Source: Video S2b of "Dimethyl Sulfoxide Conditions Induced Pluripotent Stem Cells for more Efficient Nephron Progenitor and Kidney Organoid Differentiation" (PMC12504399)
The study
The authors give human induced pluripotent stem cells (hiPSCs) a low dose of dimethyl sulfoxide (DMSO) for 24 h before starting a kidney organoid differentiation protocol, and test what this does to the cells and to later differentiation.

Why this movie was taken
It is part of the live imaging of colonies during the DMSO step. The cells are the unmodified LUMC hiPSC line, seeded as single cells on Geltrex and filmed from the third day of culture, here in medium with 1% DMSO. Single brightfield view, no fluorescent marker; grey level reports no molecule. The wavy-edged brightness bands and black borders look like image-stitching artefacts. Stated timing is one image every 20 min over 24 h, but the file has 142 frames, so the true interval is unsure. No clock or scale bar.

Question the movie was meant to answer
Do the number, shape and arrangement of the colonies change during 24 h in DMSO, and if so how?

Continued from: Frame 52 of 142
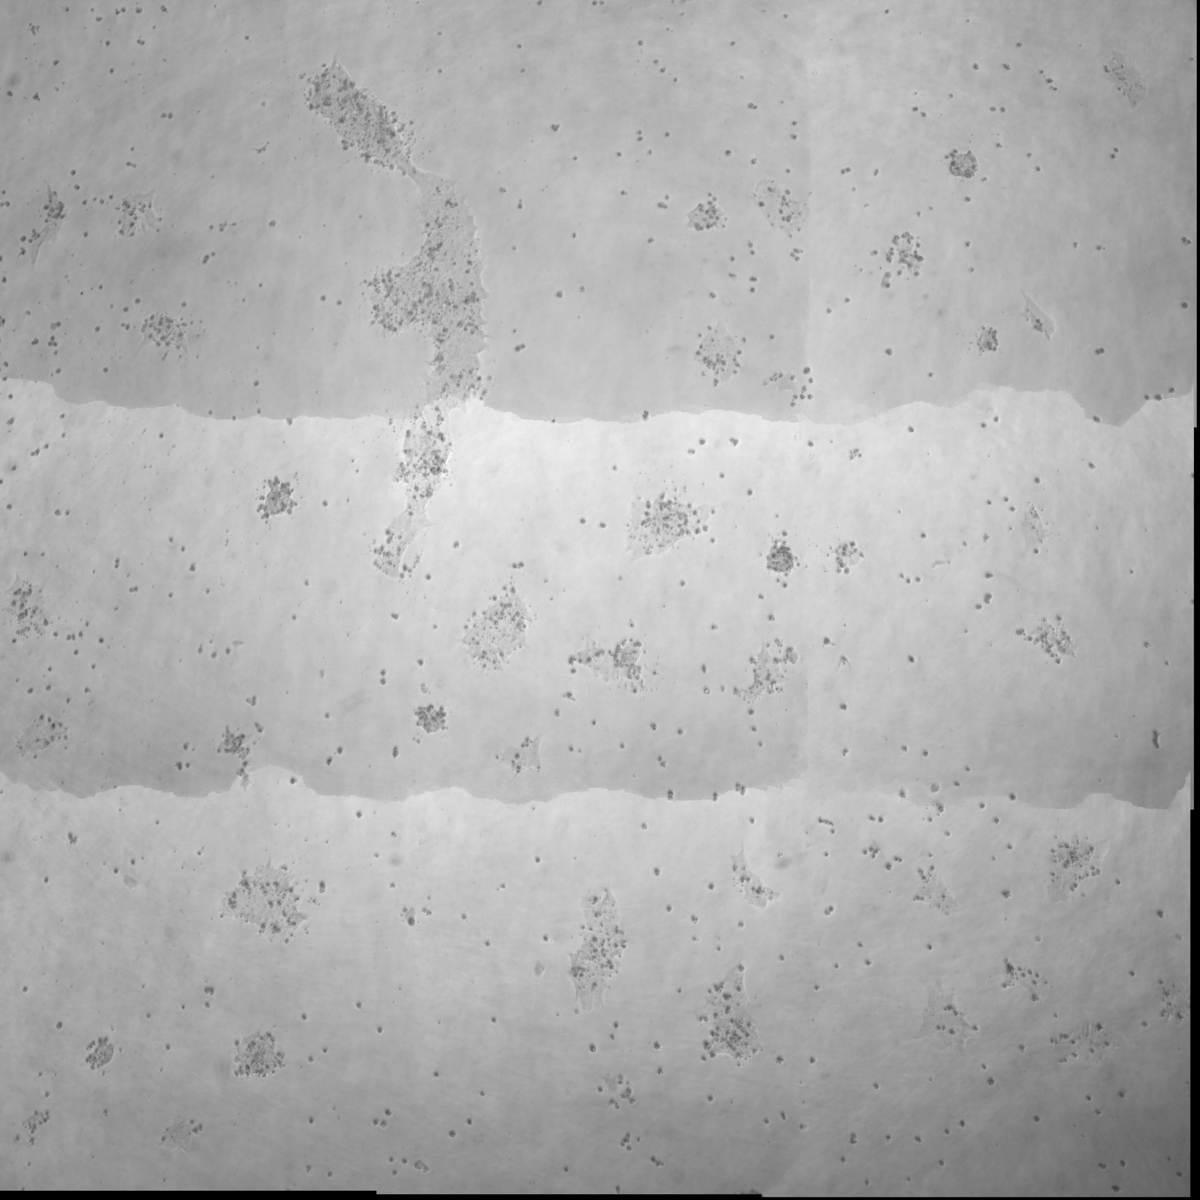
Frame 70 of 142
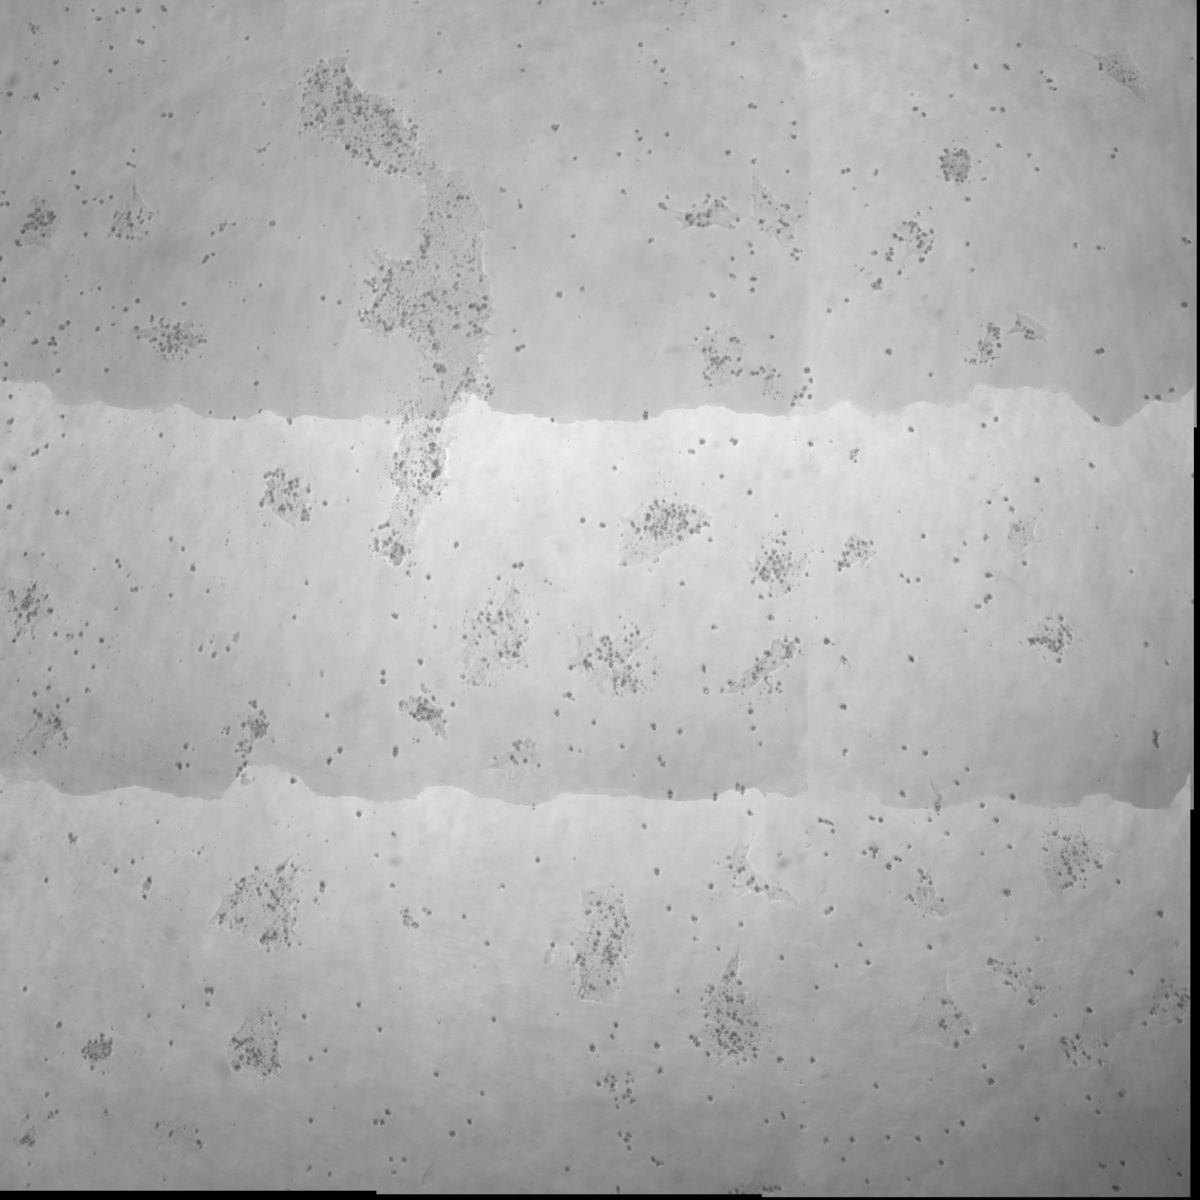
Spreading continues and reaches islands that were still compact at frame 52, but colonies no longer all move the same way. The dense round island beside the central colony holds its shape at first, then loosens and flattens over the later part of this interval, probably 3-6 h in all. The compact island near the merged pair stretches into a pointed patch, while the pair itself opens into a broad, ragged sheet. At least two other islands stay tight, which supports separate timing rather than one shared trigger.

The network's upper lobe and trunk widen, yet its lower tip narrows and gathers into a small knob, and the colony right of the merged pair thins into a diagonal strip. Adhesion and contractility are therefore still being rebalanced locally, probably through Rac-driven edges and Rho-driven tension. Corners and straight sides on several colonies suggest cells pulling between a few firm grips. A loose fragment closes on the island above the central colony, though fusion is unclear. Dark bodies persist on the sheets, so thinning has not cleared them.

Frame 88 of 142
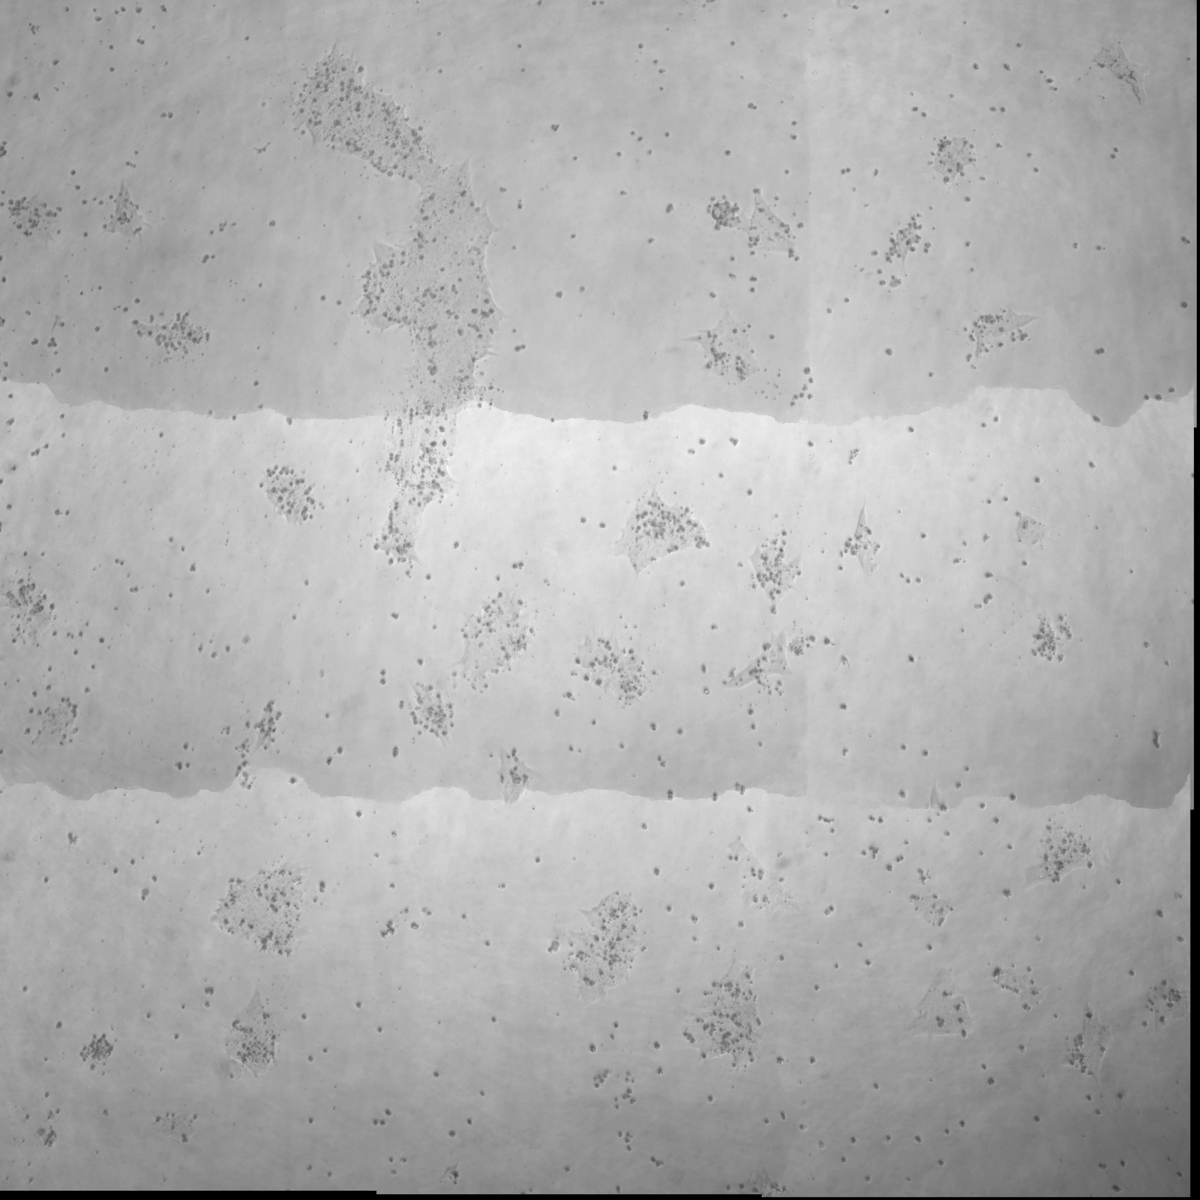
Spreading continues, but the sheets now take on angular outlines with straight or inward-curved sides, as expected when tension runs between a few firm grips. Over these 18 frames, probably 3-6 h, the central colony's basal sheet widens into a polygon, the network's trunk broadens with pointed corners, and two small neighbouring islands grow long spikes. The network's lower knob loosens, and the tight round island near the upper right begins to open, so more cells have regained integrin grip.

Contraction still recurs locally. Above the central colony, one of two neighbouring islands stretches until a thin strand reaches the other and then balls up, while its neighbour flattens into a clear triangle. The diagonal strip reverses, fanning out a thin sheet. To the right, two adjacent islands join into one, so fusion still lowers colony number. The pale triangular colony farther down stays a thin sheet and carries round bodies, so shedding does not have to break up a colony. Bodies still lie on most sheets.

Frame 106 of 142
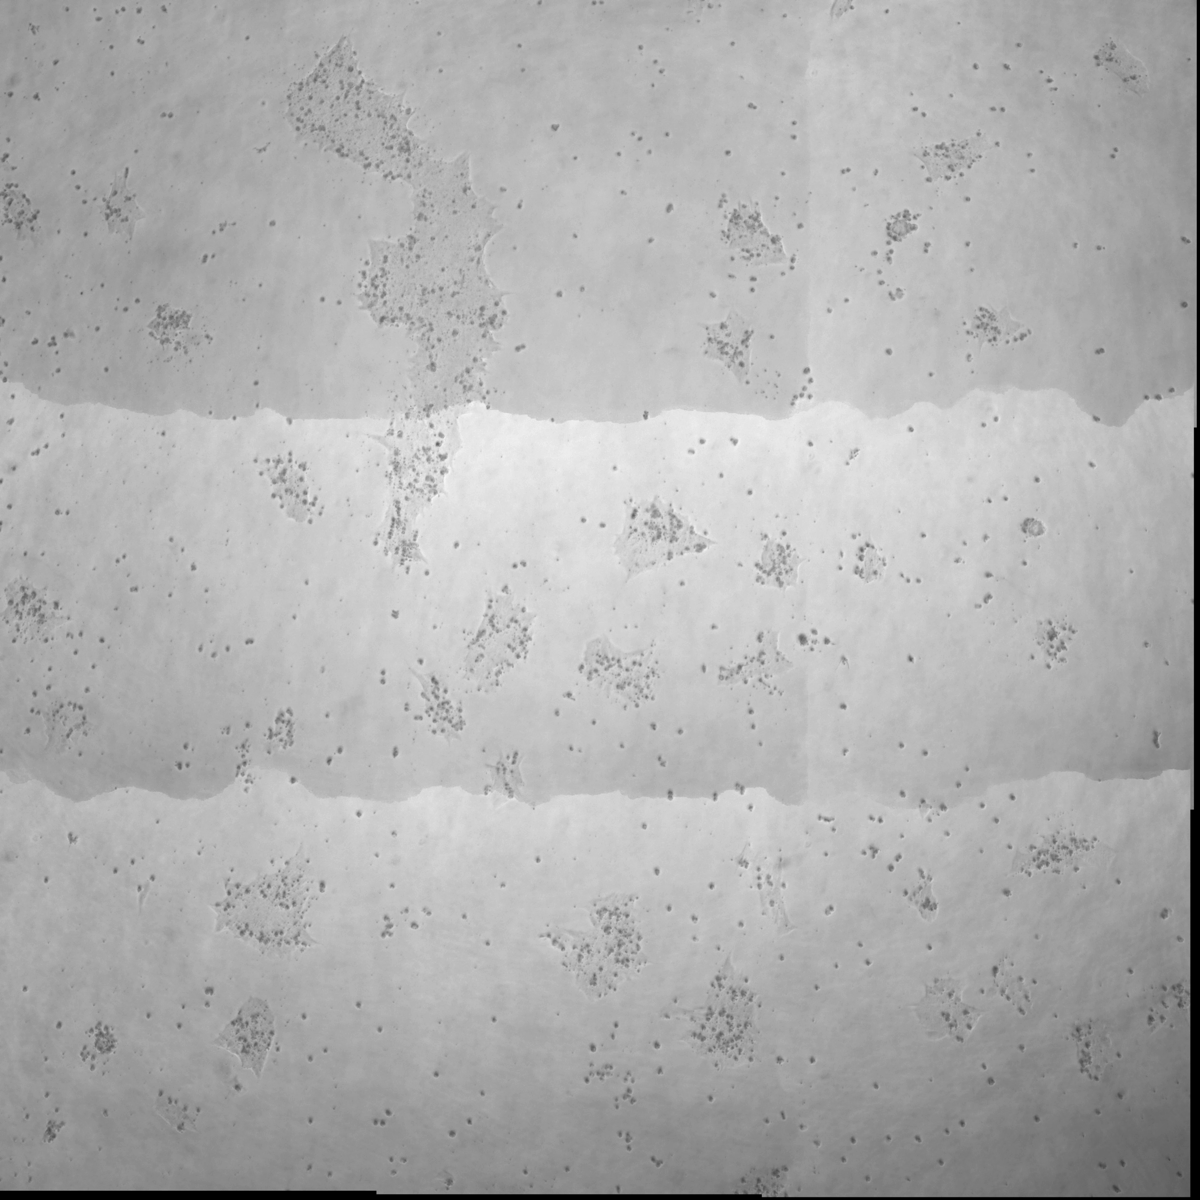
Spreading now holds in the large colonies, while small ones keep switching between gripping and contracting. Over these 18 frames, probably 3-6 h, the network's upper lobe broadens to a pointed corner and its trunk edge bows inward between protruding points, which suggests tension spanning firm adhesions. The large colony in the lower centre extends a ragged sheet to one side, and the round island near the upper right that had begun to open now spreads into a broad sheet.

Several small islands reverse. The one right of the central colony loses its long spike and rounds up, and an elongated island near the upper right gathers into a dense knob, leaving rounded bodies behind. A pale, thin patch farther right balls up late, within a few frames. It holds several cells, so this is a small colony contracting or detaching rather than one cell entering mitosis. Small colonies probably have fewer adhesions to resist contraction, so the spikes I linked to regained grip were partly temporary. The balled island and its triangular neighbour fuse, again lowering colony number without cell loss.

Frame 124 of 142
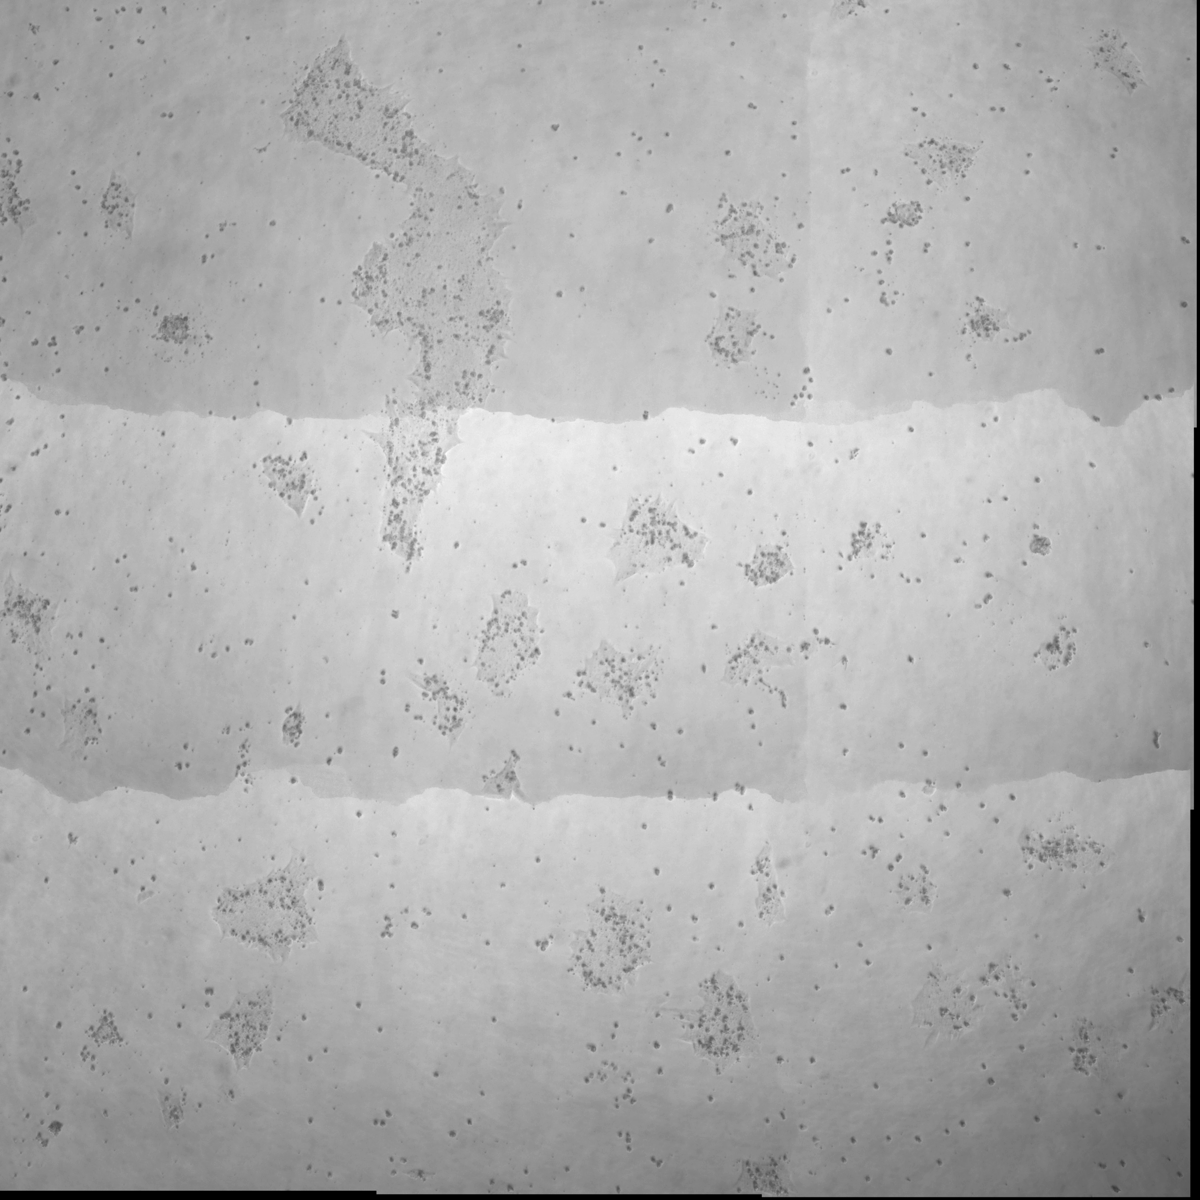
Large colonies now fill in and smooth their edges, while small ones still cycle between gripping and contracting. Over these 18 frames, probably 3-6 h, the inward-bowed bays on the outer edge of the network's trunk mostly fill and its ragged lower tip consolidates into a continuous strip; cells there have probably crawled or slid into the gaps, helped by E-cadherin junctions. The lower-centre colony does the opposite, withdrawing its side sheet and rounding up, so large colonies do not all keep their gains.

The island right of the central colony tightens further, and a loose island left of the network gathers into a dense knob. Meanwhile, the newly fused island at the upper right of the network opens out, its lower neighbour trades spikes for a broader outline, and the tight round island at the lower left finally loosens. The balled patch far right stays compact and dark without reflattening, so contraction, detachment and death all remain possible. In the lower right, the pale triangular colony extends a thin edge to the ragged island beside it and the two come into contact, so fusion is still under way.

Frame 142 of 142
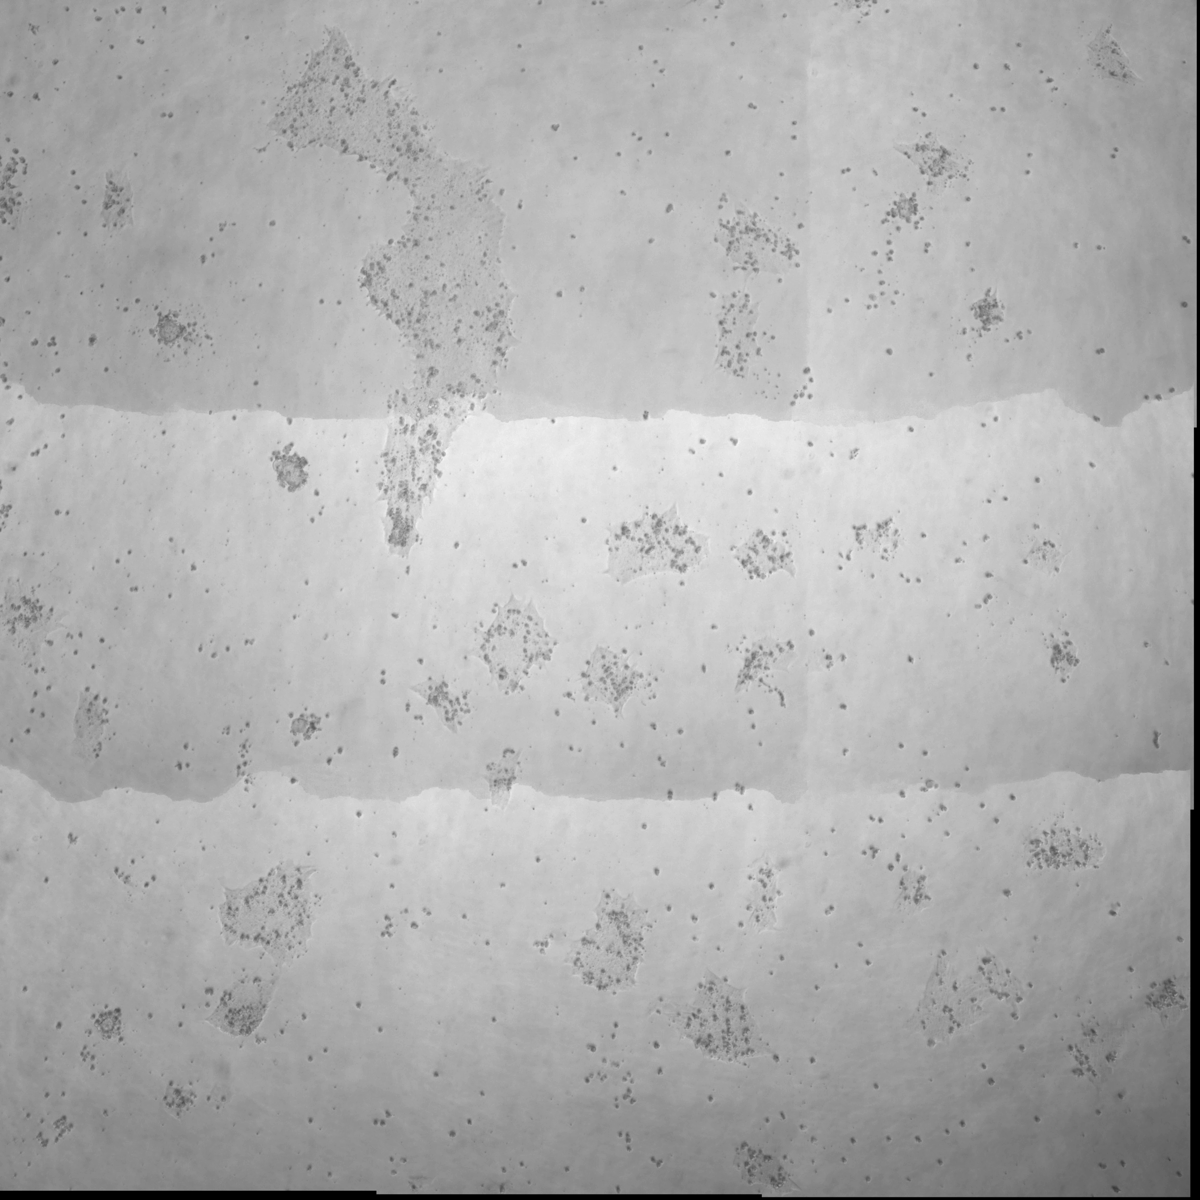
The colonies end the movie still turning over grip and tension, with no settled shape. Over these last 18 frames, probably 3-6 h, the network's trunk keeps a smooth, filled edge and its upper lobe spreads, yet its lower tip packs into a dark knob. The island beside that tip contracts into a dense ball in the second half, and one near the upper right also tightens. Meanwhile, the oval colony below the network broadens and thins, and the island right of the central colony loosens. The balled patch far right reopens into a thin sheet, so its cells had contracted and kept or regained grip, not died together. In the lower right, the pale triangular colony and the ragged island it touched become one sheet with pointed corners.

At the lower left, one colony stretches a thin sheet to its larger neighbour; they appear to touch, but a stable junction is unproven. Overall, fusion, splitting and dispersal rearranged the colonies while shape kept cycling. Colony area ends near 1.8 times its starting value, against about 2.7 times in the untreated movie, so DMSO probably delayed and limited spreading rather than preventing it.

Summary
Human iPSC colonies are epithelial sheets whose outline reflects actomyosin tension through cell-cell junctions, integrin grip on Geltrex, and cell gain or loss. The elapsed times below span the two possible frame intervals, 10 or 20 min.

The colonies began as a branched network, stretched dumbbells and small islands. By frame 17 (about 3-5 h) tension was probably outweighing grip: tips retracted, elongated colonies balled up, total colony area fell by about 8%, and the slender dumbbell's neck gave way, leaving two islands. Round bodies beaded some rims by frame 17 and formed halos by frame 34 (6-11 h), probably extruded dying cells.

By frame 52 (9-17 h) most dense colonies were flattening again, with bodies dotting the sheets. Sheets became angular by frame 88 (15-29 h). The network's trunk later widened and filled its outer bays, while small islands kept switching between compact and spread until frame 142 (24-47 h), when colony area was about 1.8 times its starting value. The tension, grip and death mechanisms are inferred, because nothing here labels them.

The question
Shape changes clearly: elongated, smooth-edged colonies (frame 1) shorten and compact (frames 3-17), then become broader, angular patches covered with bodies (frames 52-142). Arrangement changes mainly locally, because neighbours fuse or one colony splits while the overall layout persists. Number changes little: fusion (frames 34-142), splitting (frame 17) and dispersal of a few small islands nearly cancel, and an approximate count of larger colonies stays near 36-41.

The companion movies, assigned by file order, suggest that DMSO causes the early contraction. Untreated colonies do not compact: their area is already about 1.6 times its start at frame 17 and 2.7 times at the end, as neighbours join into longer networks. In the 2% movie the long colonies fold up further and area falls by about 15%. The GFP-labelled line agrees: area drops by about 20-25% early in 1% DMSO but only about 3% untreated. With one well per condition and different starting layouts, this is support rather than proof, and the dose is still not labelled.

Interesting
1. Neighbouring colonies contract and respread at different times (frames 52-142), so each probably sets its own tension-grip balance. Confidence is high for the asynchrony, low for the cause. Track colony area in replicate treated and untreated wells, with myosin and paxillin reporters, and add a ROCK inhibitor.

2. Round bodies appear at some rims by frame 17, build up by frame 34 and remain on the sheets after spreading. They could be extruded dying cells, loosened living cells or some mitotic cells, and untreated colonies gather them too. Confidence is high for the accumulation, moderate for extrusion, low for a DMSO-specific cause. Test with a live caspase-3/7 dye, a membrane-integrity dye and a histone reporter.

3. Slender bridges meet different fates. The slender dumbbell's neck snaps, the two-lobed colony's neck shortens and thickens until both lobes become one, and the network's narrow upper bridge holds through the contraction and then widens about fivefold. Slenderness alone therefore does not decide survival; load, length and grip at the two ends may matter. Confidence is high for the pattern, low for the mechanism. Seed colonies on micropatterns with different neck widths, measure traction, and cut necks by laser to read tension.

